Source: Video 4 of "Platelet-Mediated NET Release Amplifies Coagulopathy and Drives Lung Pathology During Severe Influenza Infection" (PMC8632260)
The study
The authors infect C57Bl/6 mice through the nose with influenza A virus (IAV, strain PR8) and image the living lung of anaesthetised, ventilated mice by confocal intravital microscopy. They test what platelets, thrombin and the thrombin receptor PAR4 do in severe infection.

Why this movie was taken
It compares infected mice pretreated with PBS (control) or with the PAR4 antagonist peptide TcY-NH2, given once, 20 min before infection (250 PFU). Imaging is 5 days after infection. Neutrophils are red (anti-Ly6G); platelets are green (anti-CD49b). Vessels are not separately labelled. Single panel; the first frame is labelled "IAV". The conditions are probably shown one after the other, with the antagonist clip last, but the last frame carries no label, so this order is inferred. The printed clock reads 0 s in the first frame and 47.754 s in the last; it may restart between clips. Scale bar 50 µm.

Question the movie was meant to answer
Does blocking PAR4 before infection change the number, distribution or behaviour of neutrophils and platelets in the infected lung, or their contacts with each other?

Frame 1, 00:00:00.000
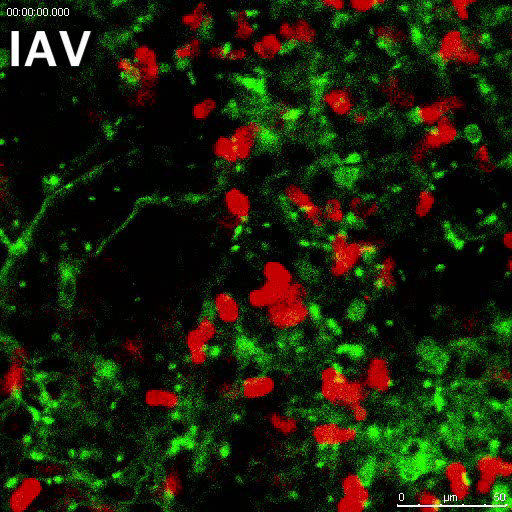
The lung's gas-exchange surface is a mesh of capillaries wrapped around air-filled alveoli. Many of these capillaries are narrower than a neutrophil, so neutrophils must deform to pass and linger even in healthy lungs, while the much smaller platelets normally slip through. Influenza injures epithelium and endothelium, recruits neutrophils and promotes thrombin formation. In mice, thrombin activates platelets mainly through PAR4, with PAR3 as a cofactor at low thrombin (PMC3566007). Activated platelets expose P-selectin, which binds PSGL-1 on neutrophils. The experiment asks whether blocking PAR4 before infection alters this inflammation five days later.

The infected lung, presumably the PBS control, holds dozens of Ly6G-positive neutrophils, some in multicell clusters and others rod-shaped, about 8 by 14 µm, as if squeezed inside capillaries. Their number alone does not show severe inflammation, because one uninfected lung filmed in this study has a similar density. What stands out is the abundant CD49b, which that uninfected lung almost lacks: platelet-sized dots, larger patches that are probably aggregates, and a diffuse meshwork. Rounder, cell-sized CD49b bodies could be NK cells, which also carry this integrin. Thin CD49b-positive lines border dark spaces and could be alveolar septa or vessel walls. Several neutrophils have CD49b signal at their edges, consistent with platelet contact, although overlap in depth could mimic it. Without a vessel label, intravascular position is a guess, and one frame cannot separate arrested from moving cells.

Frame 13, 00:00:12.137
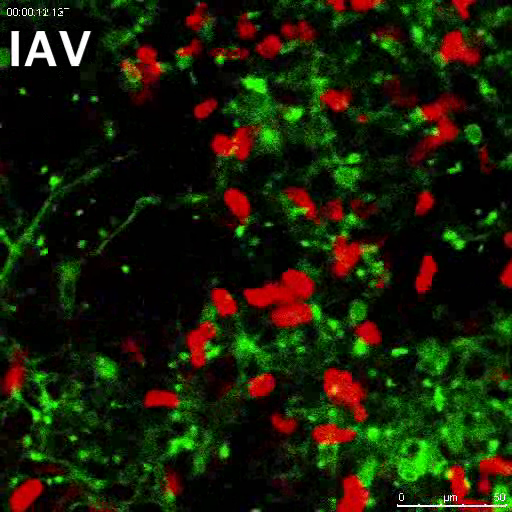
Most neutrophils stay lodged over these 12 s, but a few advance in steps, probably pushed by blood through capillaries they nearly fill. One neutrophil below the central cluster holds still for about 5 s, then bends, elongates and travels about 19 µm in 4 s, more than half of it within a single second, and stops beside a CD49b-rich patch. Neutrophils crawl at roughly 10 to 20 µm per minute, so flow fits far better than migration. The patch becomes more compact as the cell arrives, which could mean platelets being displaced or captured, but one encounter does not show adhesion. Nearby, a second neutrophil comes into focus and stretches into a rod 18 to 20 µm long while jumping across a dark area. In the central cluster, the upper cell parts from its neighbours at about 1 s, rejoins them a second later and then slides sideways.

The dark spaces are of two kinds. Platelet-sized CD49b dots change position within the dark band between the two long CD49b-positive lines, so that band is probably perfused, unlabelled vessel lumen. The rounded dark space beyond the lower line contains almost none and is probably alveolar air. The lines are therefore probably the vessel wall or the septum between blood and air.

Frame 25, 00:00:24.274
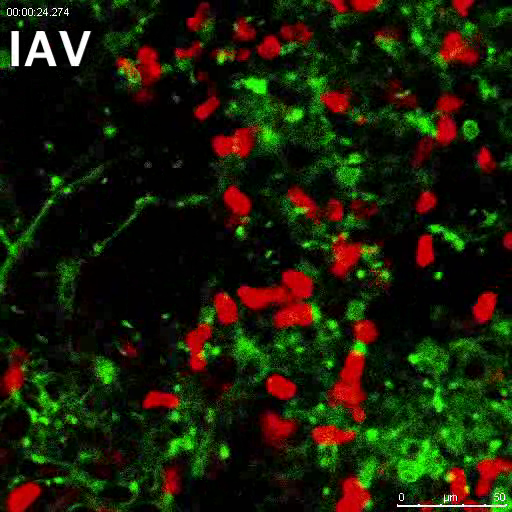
Platelet-rich material in the infected lung builds up at some sites and only passes at others. Beside a lodged neutrophil pair near the edge of the field, a CD49b patch roughly triples in area between about 13 and 24 s, consistent with local platelet accumulation. An elongated aggregate gains an end bead between about 17 and 20 s, and a compact CD49b body lands on a CD49b-rich, cell-like patch at about 21 s; both stay to the end. By contrast, a bright CD49b patch beside a neutrophil to the left of the clump appears around 18 s, has come off the cell a second later and is gone by 20 s, so it probably passed in flow.

From a neutrophil clump below the central cluster, a tapered projection reaches up about 6 µm in 4 s, draws back by about half, then reaches out again and by about 20 s abuts a compact CD49b-rich body already touching another neutrophil. The body stays between the two cells, consistent with platelets bridging neutrophils, perhaps through P-selectin and PSGL-1. The reach is too fast for crawling, so flow probably stretches the cell, or a second neutrophil slides into the plane. The lower cell of the central cluster keeps its CD49b-rich edge throughout.

Passage remains intermittent: the rod-shaped neutrophil in the dark region advances about 9 µm over 3 to 4 s and then stops, while another enters from the edge and travels about 17 µm.

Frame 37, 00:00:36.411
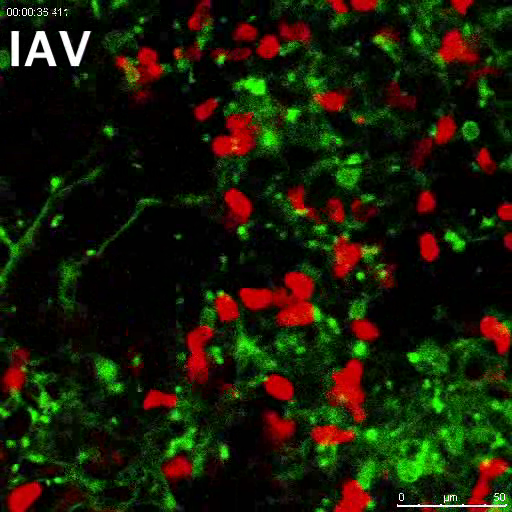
Blood flow keeps delivering neutrophils into stops within the infected lung. The neutrophil that entered from the edge advances about 12 µm within 2 s, then remains against the CD49b-rich tissue for the next 10 s. That jump followed by arrest suggests entry into a narrower or adhesive segment, although the frames cannot separate trapping from adhesion. The earlier rod-shaped neutrophil in the dark region does not move until the last second or two. Near the end, another neutrophil appears directly above an existing pair, arriving by flow or from another plane.

CD49b-rich material is less stable in places. The elongated aggregate beside the rod-shaped neutrophil loses its end bead at about 35 s, while a CD49b fragment appears briefly at the neutrophil's opposite end and its main body stays, consistent with a piece breaking off and slipping past. The patch on the lodged pair near the edge collapses between about 30 and 33 s. The compact body on the CD49b-rich, cell-like patch, however, stays throughout, so some deposits hold.

The possible bridge weakens too: the lower cell's projection shortens by about 4 µm at around 29 s, while the compact CD49b body stays in place. It is therefore probably anchored to something other than that lower cell.

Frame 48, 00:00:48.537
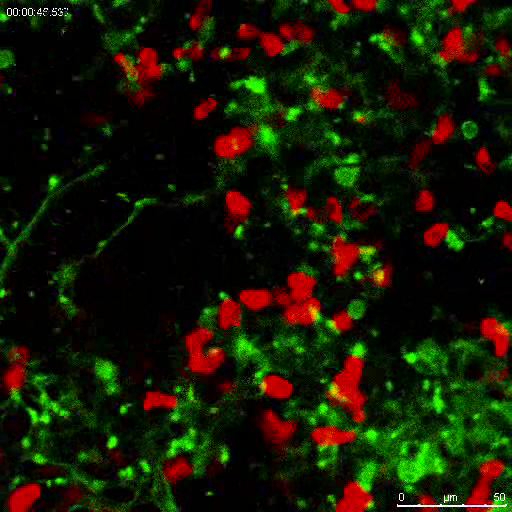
Neutrophils in the infected lung gain platelet-rich neighbours as flow shifts them. At about 37 s the long-stationary rod-shaped neutrophil turns, jumps 6.5 µm within a second onto the main body of the elongated CD49b aggregate, and stays against it for the remaining 11 s. This follows loss of the aggregate's end bead, so the neutrophil takes the vacated place. CD49b also becomes persistent on the left edge of the neutrophil clump from about 39 s, and on a nearby lodged neutrophil from about 45 s. These contacts look held, though adhesion and simple packing in a narrow vessel remain hard to separate.

Between about 39 and 42 s, the neutrophil above the compact CD49b body stretches sideways and moves roughly 10 µm toward the central cluster, again too fast for crawling, and stops against the CD49b-rich strand at the cluster's edge. The compact body remains at the tip of the lower neutrophil, so if it was a bridge, it did not hold the upper cell.

The neutrophil that joined the upper pair is gone within about 3 s, a transient visit. To the lower left of the central cluster, a faint neutrophil with a CD49b spot on top brightens after about 44 s and merges with the neighbouring clump, forming a hook around the spot. It probably rises into the plane rather than the clump bending.

The same cells persist after the label disappears, so this is still the same lung, with no antagonist comparison yet.

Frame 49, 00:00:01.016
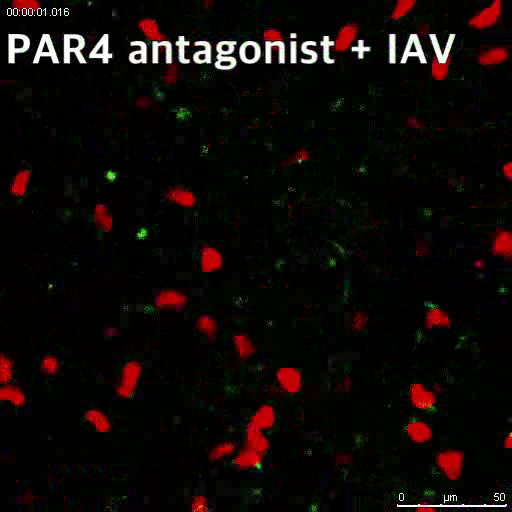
The infected lung of an antagonist-pretreated mouse still retains many neutrophils, but with far less platelet-rich material around them. This is a different animal, not a response within the first lung, and the label supports reading the first clip as the control.

Roughly 35 to 40 Ly6G-positive cells can be separated, perhaps a fifth fewer than in the control, but the labelled area is nearly halved because large clumps are rare here. The density resembles that in one uninfected lung filmed in this study, so many of these cells may belong to the normal pool held in lung capillaries. Many are still rod-shaped, and only one obvious chain of three or four remains. CD49b falls from about 13% of the field to well under 1%, leaving scattered specks, a few touching neutrophils; compression in this opening frame may hide fainter ones. Neutrophil retention therefore probably does not require large platelet aggregates.

TcY-NH2 is a short peptide given once five days earlier, so continuing receptor blockade is unlikely. Early inhibition of thrombin signalling may instead have limited platelet activation, later accumulation and vascular injury.

However, the thin lines, diffuse meshwork and larger CD49b bodies are also nearly absent, so weaker staining, depth or detector settings could exaggerate the difference. One field per condition cannot establish an effect.

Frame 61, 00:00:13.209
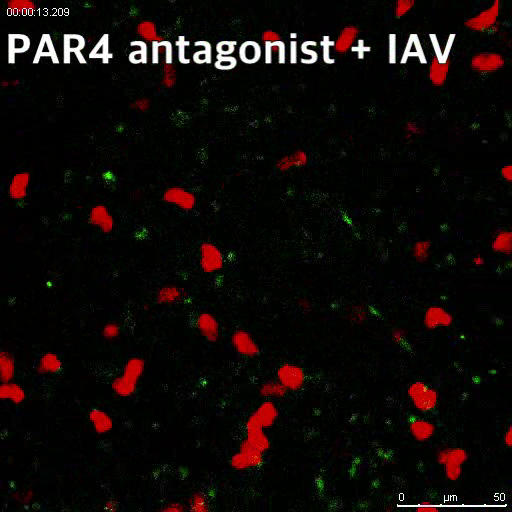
Platelets in the antagonist-treated lung mostly pass by, while neutrophils stay lodged. Many CD49b-positive specks change place from second to second, and some appear as streaks, as expected for platelets carried in flow. Several streaks follow one curved band through the neutrophil-poor area right of centre, including two of about 20 µm at 7 to 8 s, so this band is probably a wider perfused vessel. A few specks stay fixed and are probably held. CD49b also appears at the lower end of the neutrophil chain from about 7 s, strongest at 10 to 11 s. A neutrophil toward the right side of the field keeps CD49b signal over its body or edge for most of the interval, whereas a patch beside a rod-shaped cell near the centre is present around 11 s and gone 2 s later.

Most neutrophils keep their positions over 12 s, but one beside the chain leaves the plane or is swept away between 3 and 5 s. Another turns from triangular to three-lobed in place, perhaps deforming under flow or actively reshaping.

The specks form no large stationary aggregates like the control's, so the contrast lies more in aggregation than in platelet presence.

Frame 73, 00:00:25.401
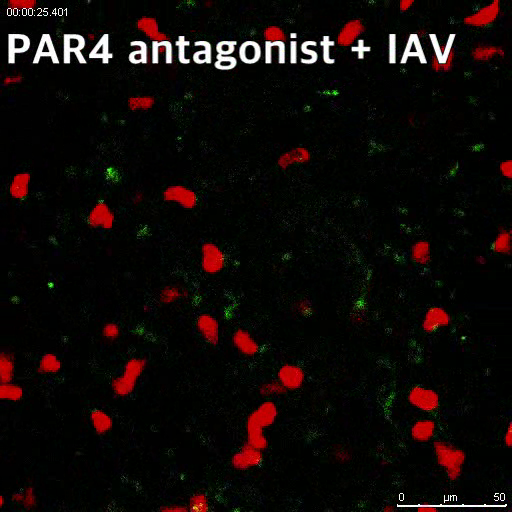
Blood flow carries platelets quickly through the antagonist-treated lung while most neutrophils stay put. Between about 15 and 19 s, CD49b draws several thin, nearly parallel streaks, the longest about 20 µm, along the curved band in the neutrophil-poor area right of centre, and curved streaks appear there again at 25 s. If each one-second frame is a single scan, the shallow streaks imply platelet speeds of about 1 mm/s, fitting a wider vessel rather than a plugged capillary. Other CD49b specks hold their places throughout, including three on the left that touch no visible neutrophil, so platelets can probably still arrest independently of neutrophils.

Neutrophil contacts are brief or weak. A bright CD49b patch lies against the lower part of the chain at about 16 s and has faded by 19 s. The upper cell of the right-hand pair elongates in place and its CD49b signal falls to about half, nearly vanishing at 21 s but flickering back afterwards, so platelets may be detaching and arriving by turns, or the depth may be shifting. The three-lobed neutrophil below it fills out into a wedge by 19 s, and the chain narrows at the neck above its lowest cell, so lodged neutrophils still deform without travelling. Several dim neutrophils fade or brighten in place, probably because the lung shifts slightly in depth, so their disappearance is not evidence of departure.

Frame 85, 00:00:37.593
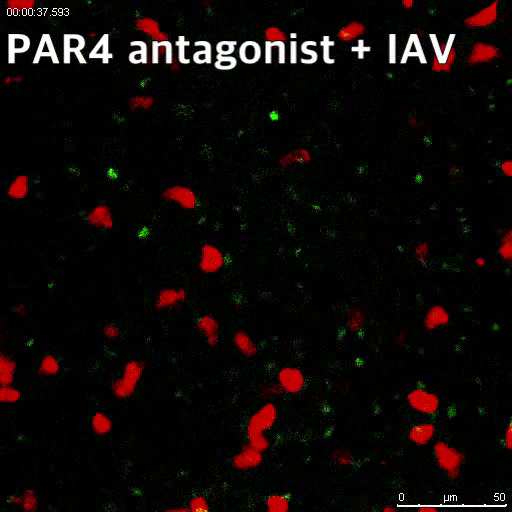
A neutrophil carrying platelet-rich material enters the antagonist-treated lung and stops, so PAR4 antagonist pretreatment has not abolished these contacts. At about 26 s the neutrophil appears beside the lowest cell of the chain with CD49b over it, while a bright CD49b spot lies over that lowest chain cell and is gone 2 s later. By 27 s the newcomer has moved about 13 µm past the chain and stopped, with a bright CD49b cap on its upper side. It then creeps only about 5 µm toward the edge of the field over the next 10 s. The cap persists until about 32 s, shifting to one side as it shrinks, and is gone by about 34 s, leaving a small speck near the cell's edge. The platelets probably detached, or the cap rotated or slid out of the plane; the neutrophil evidently stays for now without it.

Long CD49b streaks return at about 32 to 36 s along the same curved, neutrophil-poor band, the longest nearly 40 µm, supporting a wider perfused vessel there. Two CD49b specks on the left remain held. Most neutrophils stay put; several brighten or fade in place, again more likely from shifts in depth than from traffic.

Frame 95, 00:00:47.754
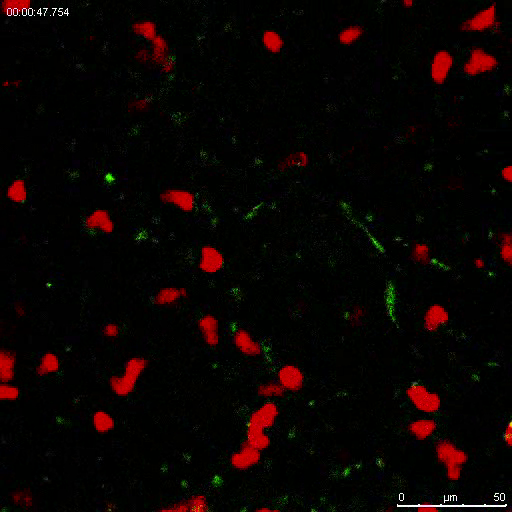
Contacts between neutrophils and platelets remain brief in the antagonist-treated lung. A bright CD49b patch appears beneath a notched neutrophil on the left around 43 s, then fades within about 2 s, leaving only a faint trace, so the platelets probably passed or only briefly tethered. Two CD49b specks near it stay put, as held platelets would.

The late-arriving neutrophil below the chain slides slowly, at less than 1 µm/s, until it leaves through the edge of the field at about 46 s. Its neighbours keep their places, so the cell itself moved; its stop was a pause in passage, and its slow exit could be creeping under pressure or crawling. Most others remain lodged, though the wedge-shaped cell regains a lobe.

At the end, CD49b streaks up to about 25 µm long run in differing directions, the main ones following the curved band seen throughout the clip, so they suggest fast platelets rounding a bend or entering branches. With the label gone, a second neutrophil group is exposed, so the chain was not the only one. Large platelet aggregates stay absent, fitting reduced aggregation with persistent neutrophil retention, but one field per condition cannot prove it.

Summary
In the influenza-infected lung, neutrophils lodge in what are probably narrow capillaries, while blood flow delivers, deforms and dislodges them and brings platelets past.

In the control clip (0 to about 48 s), dozens of Ly6G-positive neutrophils, some clustered, sit among abundant CD49b-rich patches, probably platelet aggregates. Most stay put. A few jump 6 to 20 µm within seconds and stop, too fast for crawling. CD49b-rich material both builds and breaks up: one patch on lodged neutrophils triples by 24 s and is gone by 33 s, a compact deposit lands at 21 s and stays, and an aggregate gains a bead at 17 to 20 s and loses it at 35 s. A neutrophil then jumps onto that aggregate at 37 s and remains to the end. A possible platelet bridge did not hold its upper neutrophil, which moved away at 39 to 42 s.

In the antagonist clip (clock restarted, about 1 to 47.8 s), a different mouse keeps many lodged, mostly separate neutrophils. CD49b appears as small specks, some held, and as streaks that follow one curved band from the first seconds to the last, probably platelets in fast flow through a wider vessel. One neutrophil arrives with CD49b at 26 s, keeps a cap until about 33 s, and leaves through the edge of the field at about 46 s.

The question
Partly. PAR4 antagonist pretreatment accompanies a large drop in CD49b-rich material, from about 13% of the field to under 1%, and fewer, smaller and mostly brief neutrophil-platelet contacts: compare 0, 24.3 and 48.5 s of the control with 1.0, 25.4 and 47.8 s of the antagonist clip. Contacts are not abolished. Separable neutrophils are perhaps a fifth fewer and the Ly6G-labelled area is nearly halved, because large clumps are rare; clumps hide cells, so the true fall in number is uncertain. One uninfected lung in another movie of this study has a similar neutrophil density, so the cells that remain may be largely the normal lodged pool. Neutrophil behaviour looks similar: mostly lodged, with occasional displacement.

One field per condition, no vessel label, and possible differences in staining, depth or region mean the movie illustrates an effect without establishing it. It cannot show whether early PAR4 blockade acted directly on platelets or by lessening later injury.

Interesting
1. Control neutrophils advance in jumps and then stop. Pressure may push them through constrictions until they plug the next one. Flow-driven movement is fairly certain; plugging is uncertain. Labelled plasma and tracked red cells would show whether flow stops behind them, and blocking integrins would separate adhesion from trapping.

2. CD49b in the control also marks a diffuse meshwork, rounded cell-sized bodies and thin lines. Moving specks fill the space between two of these lines but largely spare a rounded dark space beyond, so the lines probably separate blood from air. In other movies of this study an untreated infected lung has a similar meshwork, while an uninfected lung and infected lungs given anti-CD18 or lacking CD41 have almost none. Loss in the CD41-deficient lung fits platelet aggregates, but NK cells, nonspecific binding or simply milder injury remain possible. Co-staining CD41 and NKp46, with an isotype control and platelet depletion, would show whether the drop reflects platelets alone.

3. Some CD49b specks in the antagonist lung stay held without touching any visible neutrophil, while others streak past at perhaps 1 mm/s. Platelets may still adhere to injured endothelium independently of PAR4. Persistence is clear; adhesion is only plausible. A vessel label, a second platelet marker and blockade of GPIb or von Willebrand factor would test it.

